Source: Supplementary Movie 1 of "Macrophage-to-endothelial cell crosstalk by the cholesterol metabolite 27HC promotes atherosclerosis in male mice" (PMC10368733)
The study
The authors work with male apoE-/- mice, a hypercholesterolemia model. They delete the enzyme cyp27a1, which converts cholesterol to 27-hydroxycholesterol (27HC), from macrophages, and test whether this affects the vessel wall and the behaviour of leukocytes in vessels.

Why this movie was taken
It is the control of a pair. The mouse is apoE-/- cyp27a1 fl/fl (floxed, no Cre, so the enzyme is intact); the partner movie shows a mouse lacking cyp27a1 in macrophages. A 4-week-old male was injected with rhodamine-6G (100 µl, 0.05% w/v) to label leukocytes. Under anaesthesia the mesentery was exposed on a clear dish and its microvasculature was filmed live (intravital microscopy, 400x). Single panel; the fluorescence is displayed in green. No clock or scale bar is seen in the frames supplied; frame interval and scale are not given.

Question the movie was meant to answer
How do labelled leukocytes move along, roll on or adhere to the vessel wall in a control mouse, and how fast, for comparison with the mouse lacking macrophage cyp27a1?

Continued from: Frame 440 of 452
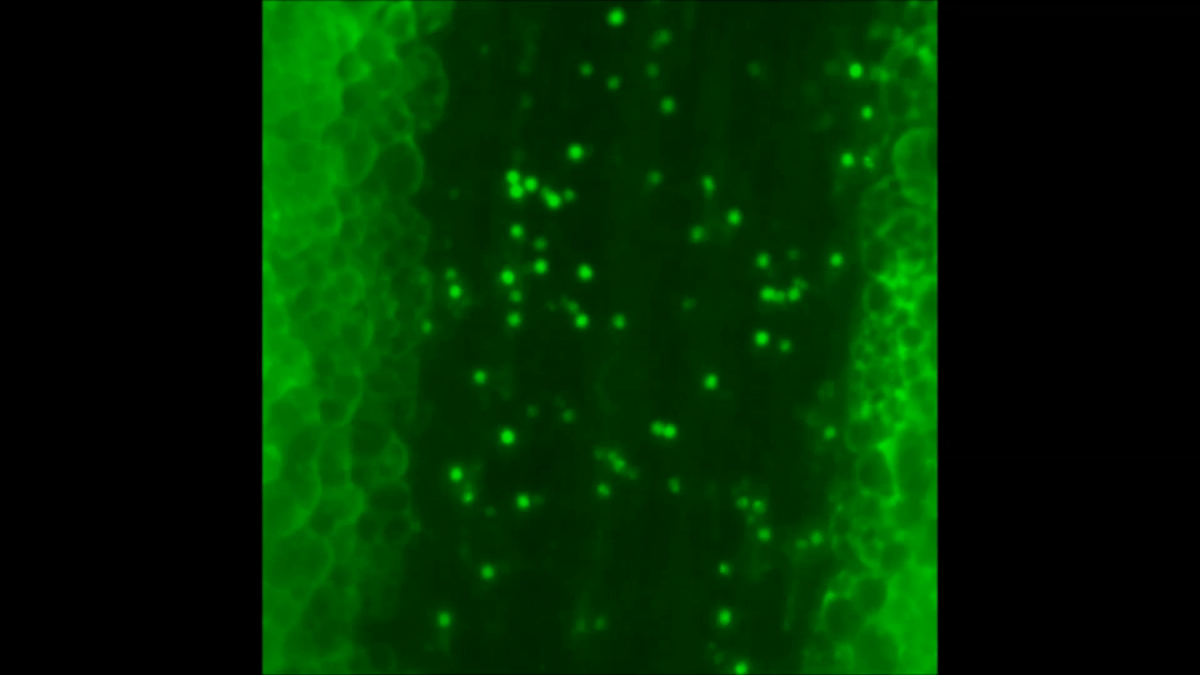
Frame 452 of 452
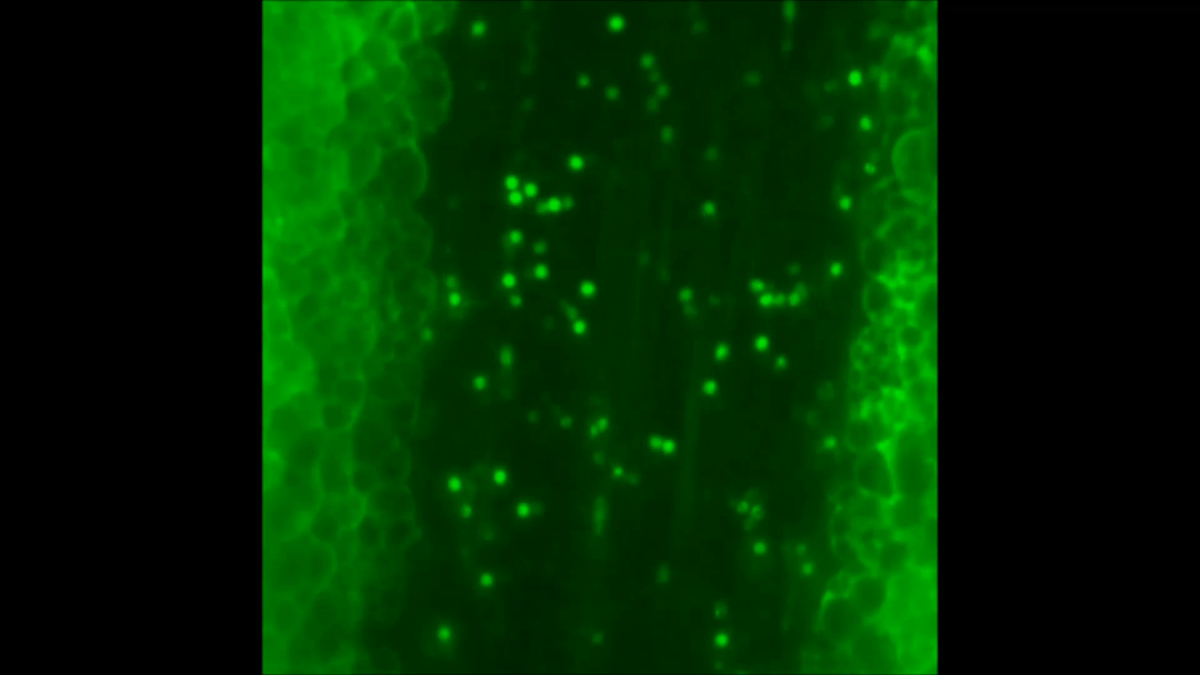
The leukocytes are still rolling as the movie ends, in a last round of slips and recaptures. A bright mid-vessel cell streaks at frame 444 and is compact about six diameters on by frame 446. Two more smear side by side at frame 446; by frame 450 they are held about four and eight diameters downstream, so a shared disturbance may have freed both, but recapture came at different places. Two cells on the denser side slip later, around frame 450, while slow neighbours creep on.

Near the opposite wall, one leukocyte joins the slow cluster by frame 446, and the cluster advances only about a third of a diameter. Another slips nearly three diameters and is held by frame 450.

Across the movie, this control endothelium supports sustained, uneven rolling, with new cells replacing those lost; I saw no convincing firm arrest. Actual speed needs time and scale, and any macrophage cyp27a1 effect needs the partner movie.

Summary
Leukocytes roll along a mesenteric vessel, probably a venule, some steadily and others in cycles of holding, slipping and recapture. In other venules, selectin bonds do this work; here the bonds are inferred from movement. At least three leukocytes appear to stay in contact with the wall for essentially the whole movie, each advancing about 15–17 cell diameters. From frame 1 to 128, a chain of three advances about six diameters, folding as its members roll at different rates. Other cells jump two to ten diameters within a few frames and then creep again, while some disappear into the stream. New arrivals become compact and creep, for example at frames 155–159 and 416–420, so capture replaces losses. Slow cells crowd near the wall opposite the denser group by frame 110, and that first cluster opens from about frame 131. A later cluster gains members at frames 231–239, sheds one at 284–288 and loosens by 337. Grouping is therefore temporary. Rolling continues to frame 452 without convincing firm arrest.

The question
This movie answers the question partly. In this control mouse, most leukocytes that can be followed roll unevenly; the typical advance between slips is about one diameter per 25 frames (middle half about 0.9–1.4), the slowest only a third to a half (for example frames 371–416). Frames 1–128 show slow rolling and 159–167 slips and recaptures. I saw no convincing firm arrest, and the followed cells were almost never below a quarter of a diameter per 25 frames. The rolling fraction cannot be given because free-flowing cells are mostly faint streaks. Each image is held for three frames, so event times are good to about three frames; without frame interval or scale, absolute speed is unavailable. In the partner movie, of a mouse lacking macrophage cyp27a1, about five or six bright leukocytes are in view at once against about 46 here, and they roll roughly 2.5 times farther per 25 frames. That difference fits weaker leukocyte–endothelial interaction without the enzyme, but it is one vessel per genotype, the partner's background is brighter, and equal recording rates are assumed, so it cannot show a genotype effect.

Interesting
First, leukocytes favour certain paths and slow at certain places: a narrow file lies on the denser side at frames 251 and 350, and crowds occupy nearly the same place near the opposite wall at frames 251 and 452. Local rolling speeds in the first and second halves of the movie agree (rank correlation about 0.7), though some cells span both halves and flow differs across the vessel. Selectin-rich endothelium or inflow from a side branch could explain this. The repetition is visible; the cause is uncertain. Mapping capture sites, staining P-selectin and measuring flow would help.

Second, some cells slip abruptly, while others speed up and lengthen gradually (frames 163–183, 211–227). Tethers may fail together or in turn. I am moderately confident of the two patterns, less of the cause, because motion blur adds length. Faster, higher-magnification imaging with selectin blockade could test it.

Third, neighbours sometimes slip together (337–341, 420, 446), and several slips bunch at 361–371 and 379–383. Yet in about 200 slips and losses counted across the vessel, the number per image varies just as chance predicts, so large flow surges are unlikely to drive most slips. Cells that are apart show no excess of shared slips with neighbours; touching cells are too hard to follow to exclude collisions. Hand-tracked pairs, with flow and passing cells measured, could decide.

